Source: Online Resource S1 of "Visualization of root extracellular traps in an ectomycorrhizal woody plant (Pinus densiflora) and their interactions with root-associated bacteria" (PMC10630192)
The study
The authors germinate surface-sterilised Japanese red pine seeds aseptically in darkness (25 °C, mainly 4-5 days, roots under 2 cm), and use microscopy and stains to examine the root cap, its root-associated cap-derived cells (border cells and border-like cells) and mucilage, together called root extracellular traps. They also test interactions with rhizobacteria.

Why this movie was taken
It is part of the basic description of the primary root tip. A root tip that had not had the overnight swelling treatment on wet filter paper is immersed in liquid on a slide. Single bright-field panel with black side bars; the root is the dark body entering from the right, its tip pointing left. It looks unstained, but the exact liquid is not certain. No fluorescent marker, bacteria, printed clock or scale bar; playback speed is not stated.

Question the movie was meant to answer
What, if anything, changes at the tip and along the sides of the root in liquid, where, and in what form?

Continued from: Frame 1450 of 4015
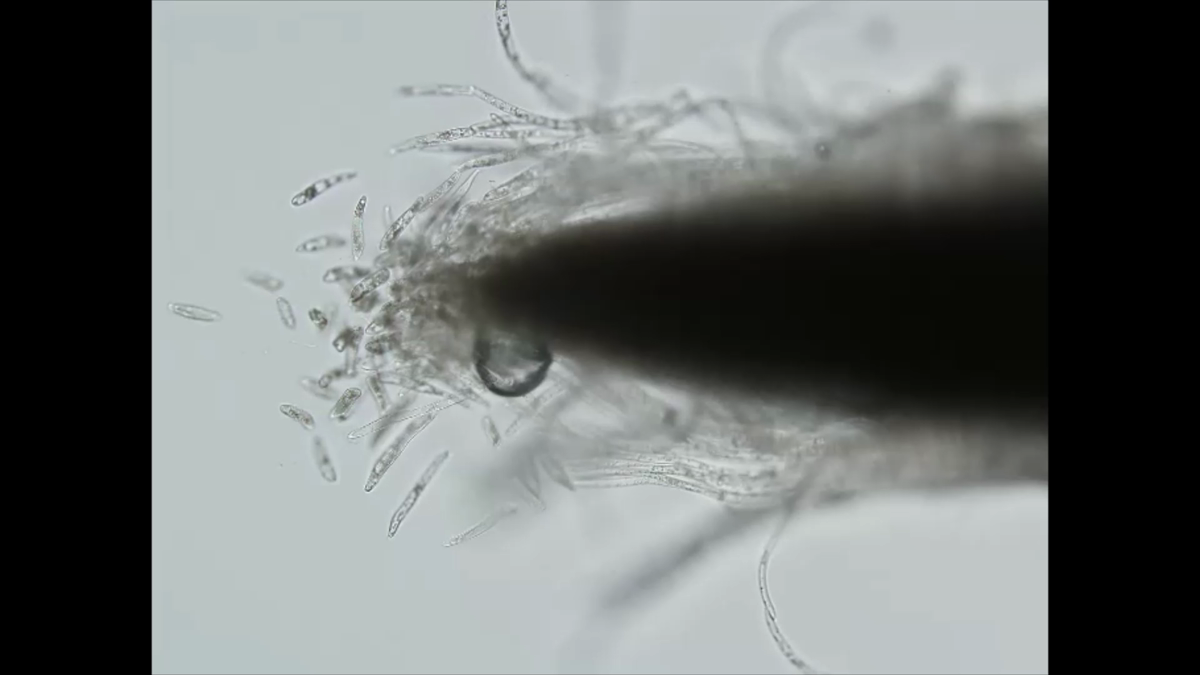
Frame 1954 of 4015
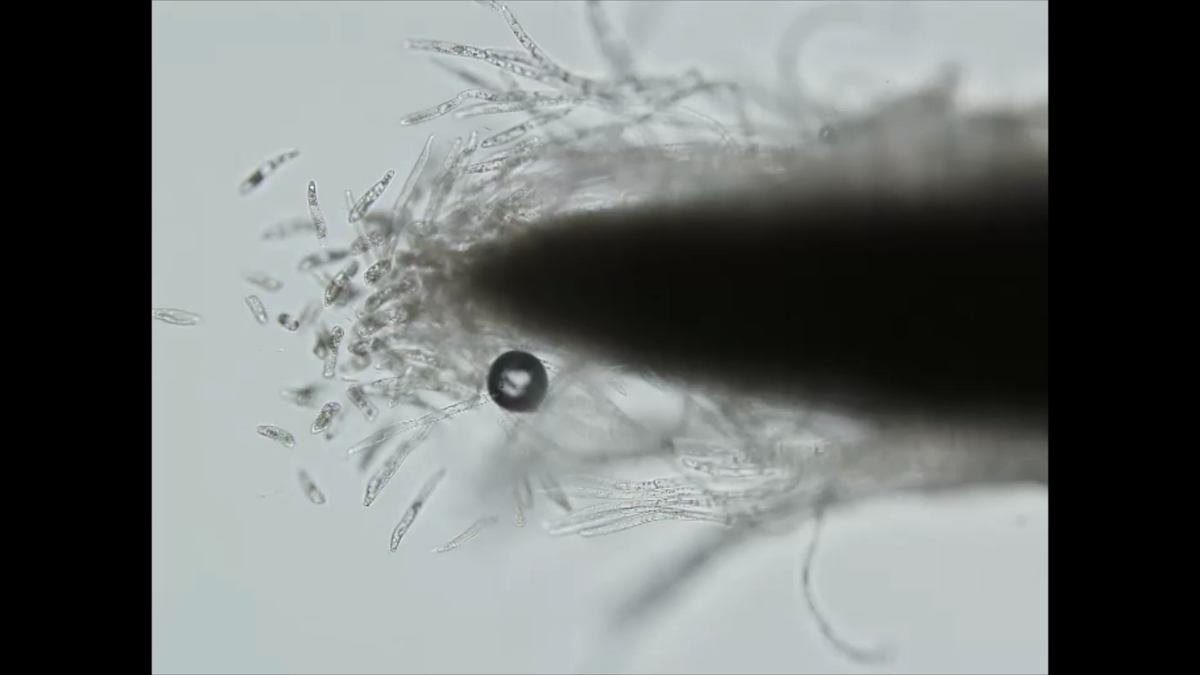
The trap keeps expanding, mainly by opening space between cells, but more slowly: apical cells advance roughly a third more slowly than in the preceding stretch. Released apical cells travel outward with little change in length or order, so swelling of the unseen mucilage remains a better explanation than cell growth, and slowing is what a hydrating gel would do as it takes up water. One advancing cell has drawn alongside the stationary free cell and slightly passed it without displacing it, so that cell probably adheres to the slide or lies at a different depth.

Beside the apex on the first-wetted flank, a granular cell separates from an apparent file, probably as an end-to-end contact fails, while slender cells behind it rise to point outward. On the other flank, sheet cells fan apart at their free ends, and the long file swings rearward until its curved tip shows, its base still held.

The bubble, previously pressed against the cap, moves clear and becomes smaller and round. This supports trapped air; spreading cells may have released it, helped by the root tip continuing to lean away from it, while dissolution may have shrunk it.

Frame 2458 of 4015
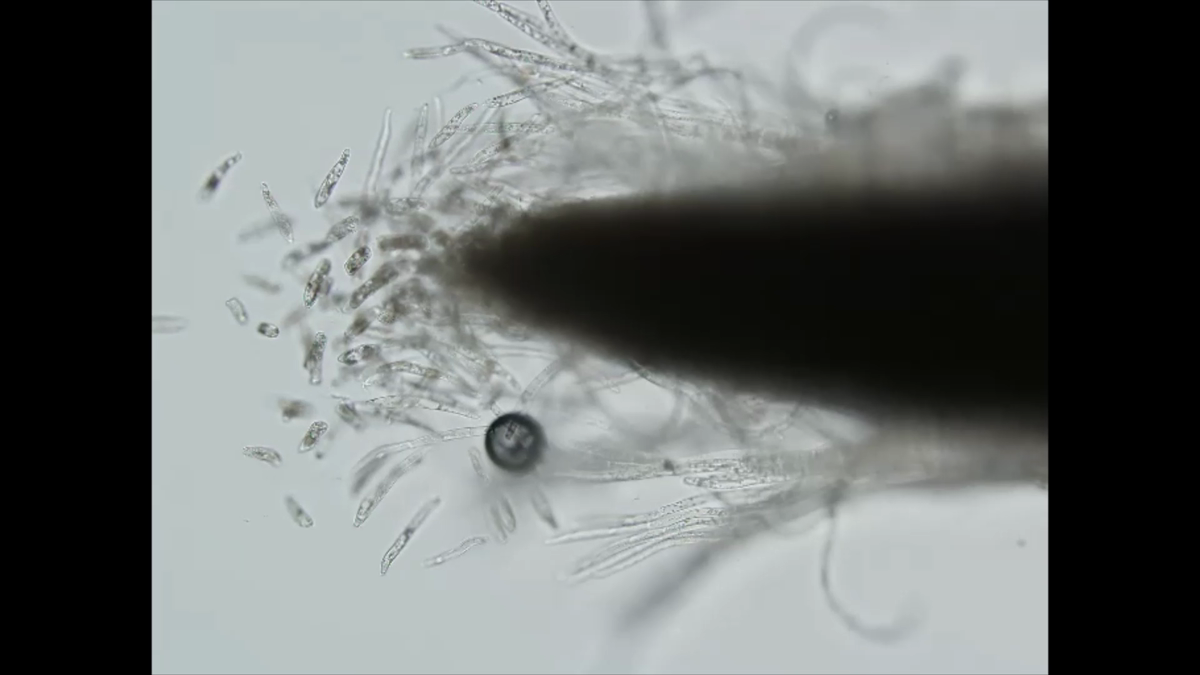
The trap is still expanding radially, and the loosening now reaches cells lying deeper against the cap. Apical cells move forward, while those beside each flank also move sideways away from the root. This divergence argues again for a swelling matrix rather than a current. The leading cells seem to advance slightly more slowly late in the interval, so hydration may be easing. One short free cell barely moves as neighbours pass it, consistent with adhesion or a different depth.

Behind the leaders, the packed mass opens into distinct granular and slender cells, including a stout one close to the apex, although a focus change exaggerates their emergence. The granular cell beside the first-wetted flank is now clearly free.

The later-wetted sheet splays into finger-like cells still joined at their bases. The bubble moves steadily outward alongside a jointed file, probably carried by the expanding cells and unseen mucilage. Its nearly constant size gives no support here for my suggestion that it was dissolving.

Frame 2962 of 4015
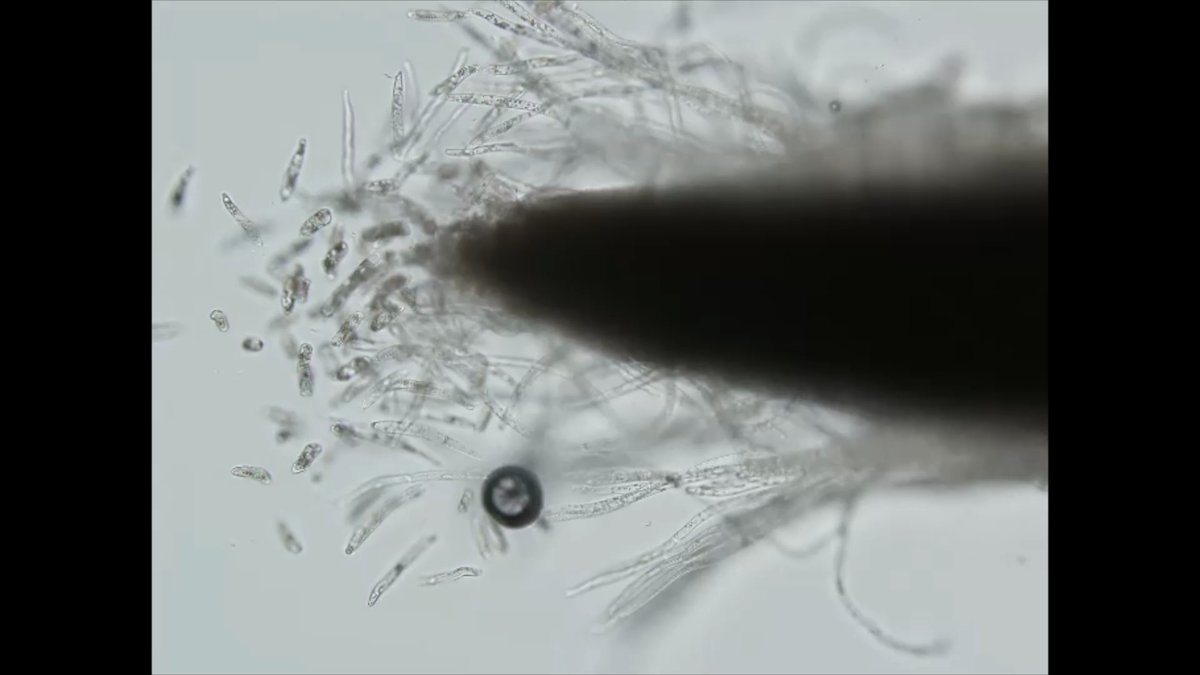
The trap is still opening outward, but no longer evenly. Leading cells toward the first-wetted side keep advancing steadily, whereas short cells ahead of the apex creep forward much less. Files on both flanks move farther sideways, so the hint of easing may apply only to parts of the trap. Differences in mucilage amount, hydration or adhesion to the slide could explain this. The foremost cell rotates and veers slightly back toward the root axis, and short cells near the axis also slip a little toward the later-wetted side. The root tip meanwhile keeps leaning the opposite way, so a single current carrying everything cannot explain both; local flow or uneven expansion between tip and cells might.

On the later-wetted flank, the tips of the finger-like sheet swing away from the root with their bases still joined, while slender cells nearer the cap become more widely spaced. The long file's hook opens rearward, fitting relaxation of a bent strip that remains anchored. The bubble keeps moving outward, slightly outpacing its neighbouring file, so the two are not rigidly coupled. Released cells keep their lengths and granular contents, with no visible bursting. Refocusing sharpens some deeper cells, so not all are newly released.

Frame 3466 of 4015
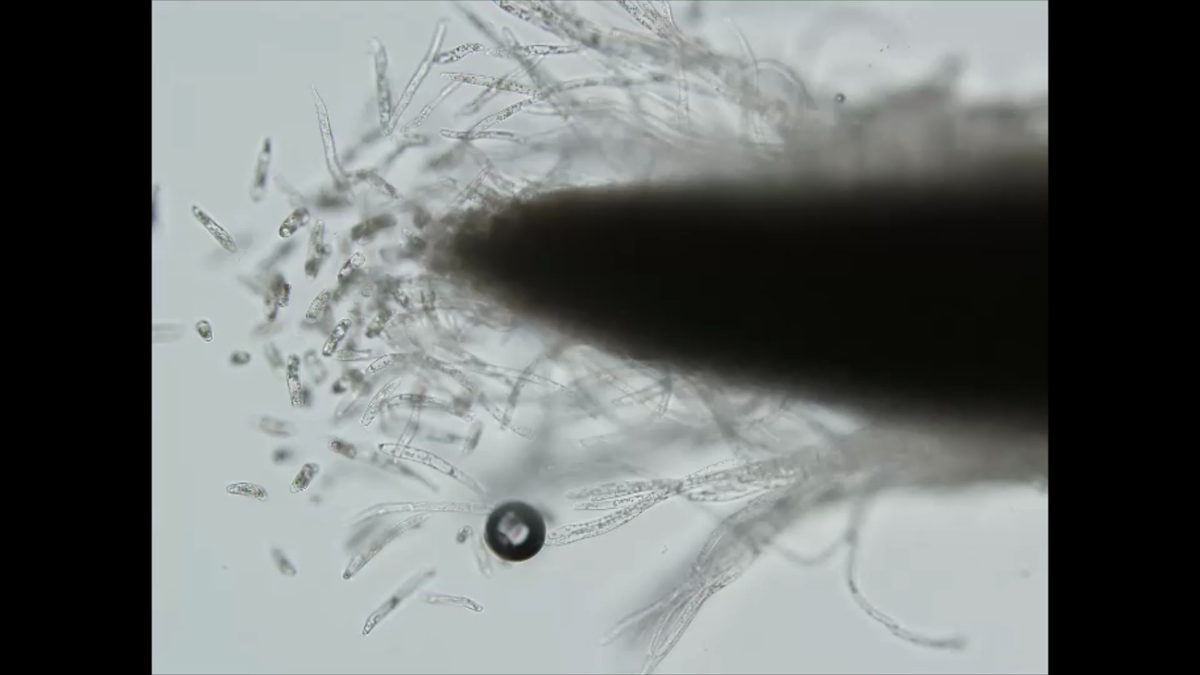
The trap keeps expanding, now clearly more slowly. The outward advance of the bubble, most tracked apical cells and the attached files on the first-wetted flank drops, and the lean of the root tip toward that flank falls by about half. Parallel slowing of all these parts fits a shared driver, probably mucilage nearing the end of its swelling.

A slight sideways drift persists on top of the radial spread. Cells ahead of the apex on the first-wetted side travel forward and slightly back toward the root axis, and the foremost reaches the edge of view. Free cells beside the later-wetted flank move mainly away from the root. Weak local flow may contribute, but attached cells on the first-wetted flank still move outward and the tip leans against the drift, so flow alone does not explain the pattern.

Close to the apex, one elongated dark body resolves into two granular cells with a gap between them. Its overall length does not change, so they were probably already end-to-end neighbours and changing focus has exposed the gap.

The finger-like sheet pivots as a bundle, away from the root and rearward, and opens a gap from the neighbouring jointed file. Its joined base acts as a hinge, so adjacent strips peel independently. Apical cells mostly disperse singly, and no bursting is visible.

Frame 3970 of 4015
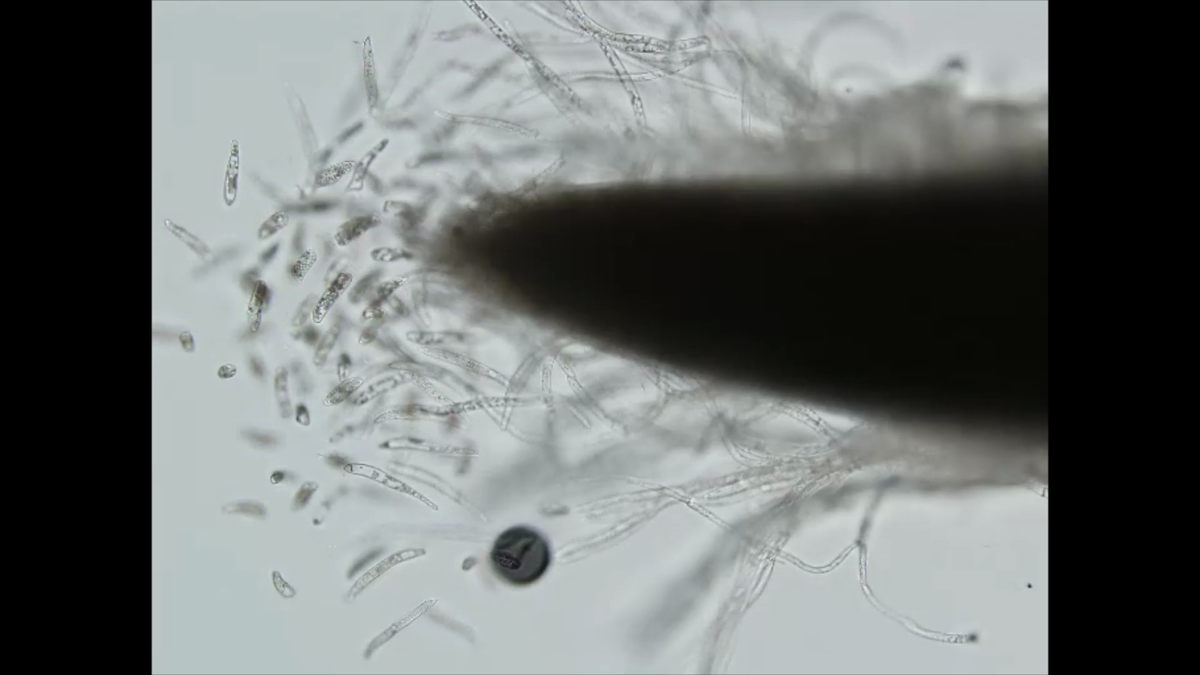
The trap is still expanding slowly at the end of the movie, so release has not visibly reached a limit. Cells ahead of the apex creep forward, and the bubble and nearby free cells shift away from the later-wetted flank, the bubble by only about a third of its diameter. The root body, which had been leaning toward the first-wetted flank, is now almost still. Divergence around a nearly still root continues to fit swelling mucilage, perhaps with weak flow.

Most of the newly visible cells come from refocusing, not new release. Different cells sharpen at different depths, showing that the trap surrounds the cap in three dimensions.

In focus, the long file on the later-wetted flank is a chain of slender cells that meets or crosses another strand, its shape little changed. Short, granular cells still dominate ahead of the apex, and longer, clearer cells and files along the flanks. This probably reflects different cap origins and wall adhesion; soybean roots show a similar layout, with short border cells at the cap and elongated ones farther back, partly in attached stacks [PMC7650559]. Many cells retain structured contents and none visibly bursts, although viability and mucilage remain untested.

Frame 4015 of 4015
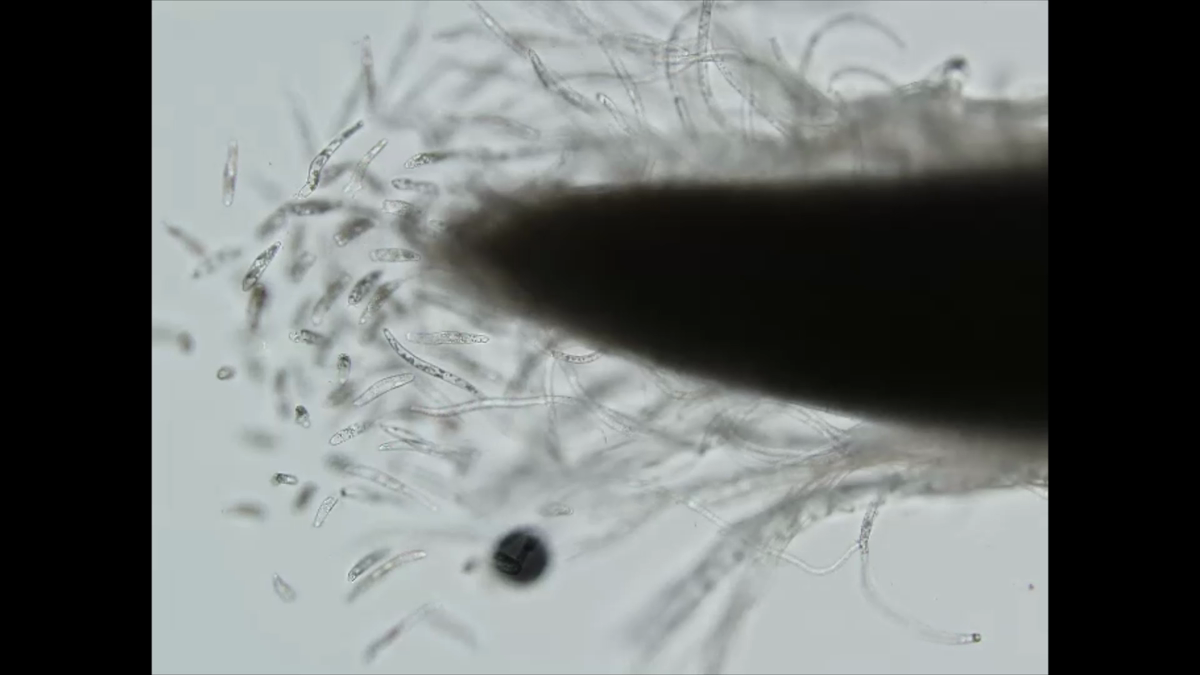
The root cap makes no new visible release in this last short interval. The free cells, bubble and long file essentially keep their places, so any remaining expansion is too slow to see here, and this stillness does not show that swelling has ended. The cells that sharpen or fade do so through refocusing. Arched files on the first-wetted flank come into view as the finger-like sheet on the other flank blurs, so the trap surrounds the root at several depths.

At this depth, a long, granular cell lies between the apex and the later-wetted flank. The division I drew between short granular and long clear cells is therefore a gradient rather than a sharp boundary.

Overall, after wetting, the apex disperses mostly single border-like or border cells, while the flanks lift connected files and sheets. Hydrating mucilage acting on already weakened wall contacts probably drives this, but without a mucilage stain that remains inferred.

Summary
The root cap makes cells internally and pushes older ones to its surface, where, as known from other roots, weakened wall contacts and secreted mucilage prepare them for release. Frames 1-82 show an apparently dry tip with collapsed surface cells, one folded sheet and a few free cells. Liquid arrives by frame 91 and covers the apex by frame 109, without a burst of release. By frames 199-208 the folded sheet has broken into slender pieces parted from the cap, and loose flank material appears, partly through refocusing. By frame 442, attached cells arch outward and the curled apical cells fan forward. By frame 946, single cells disperse around the apex while files and sheets peel from the flanks. Expansion continues to the end but slows, apical cells moving less than half as fast late in the movie (after frame 2962) as in frames 946-1450. Meanwhile the root tip leans gradually toward the first-wetted flank, shifting the body behind the cap by about a sixth of its width, and nearly stops leaning by frame 3970. Cells diverge in every visible direction and some move opposite to the leaning tip, which favours swelling mucilage over flow alone, although weak late drift probably contributes. The mucilage itself is never seen. Elapsed times are unknown because playback speed is not stated.

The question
Immersion changes both apex and flanks, but in different forms. The apex releases mainly single, often granular cells that spread radially (frames 946-3466). The flanks lift long files and sheets, many still anchored at their bases (frames 442-3466). Frames 1 and 109, against 946 and 2458, show this best. The movie answers what, where and in what form clearly for this root. It answers the cause only partly: wetting comes first, but there is only a brief dry baseline, no lasting unwetted control, mucilage stain or replicate, and focus changes prevent reliable cell counts. Some cells were already loose at the start, so water probably deploys prepared cells.

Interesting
First, released cells grade from short and granular ahead of the apex to long and clearer along the flanks. This could reflect different cap origins, with starch among the granules; soybean has short border cells at the cap and elongated ones, partly in attached stacks, farther back [PMC7650559]. The gradient is fairly certain, its meaning in pine is not; iodine staining and lineage tracing in sections would test it.

Second, flank strips swing outward on anchored bases, as if wall contacts fail in a set order. The motion is clear, but stored bending or uneven water uptake is a guess. In pea, separating border cells curve away from the root and carry certain wall polymers on their outward face, proposed to help the bending [PMC7154840]. Varying osmotic strength, comparing killed roots, and labelling wall polymers with antibodies would separate passive hydration from living control.

Third, a probable air bubble leaves the cap and travels outward among the spreading cells, about one diameter in frames 1954-2458 but only a third of one in frames 3466-3970, while the cells also slow and the root tip leans away. An unseen, deformable gel may carry it, and the lean could be the same gel pushing unevenly on the tip; flow, or movement of the root itself, is possible, so confidence is low. India ink exclusion and tracer beads inside and outside the trap would reveal any gel and its movement.

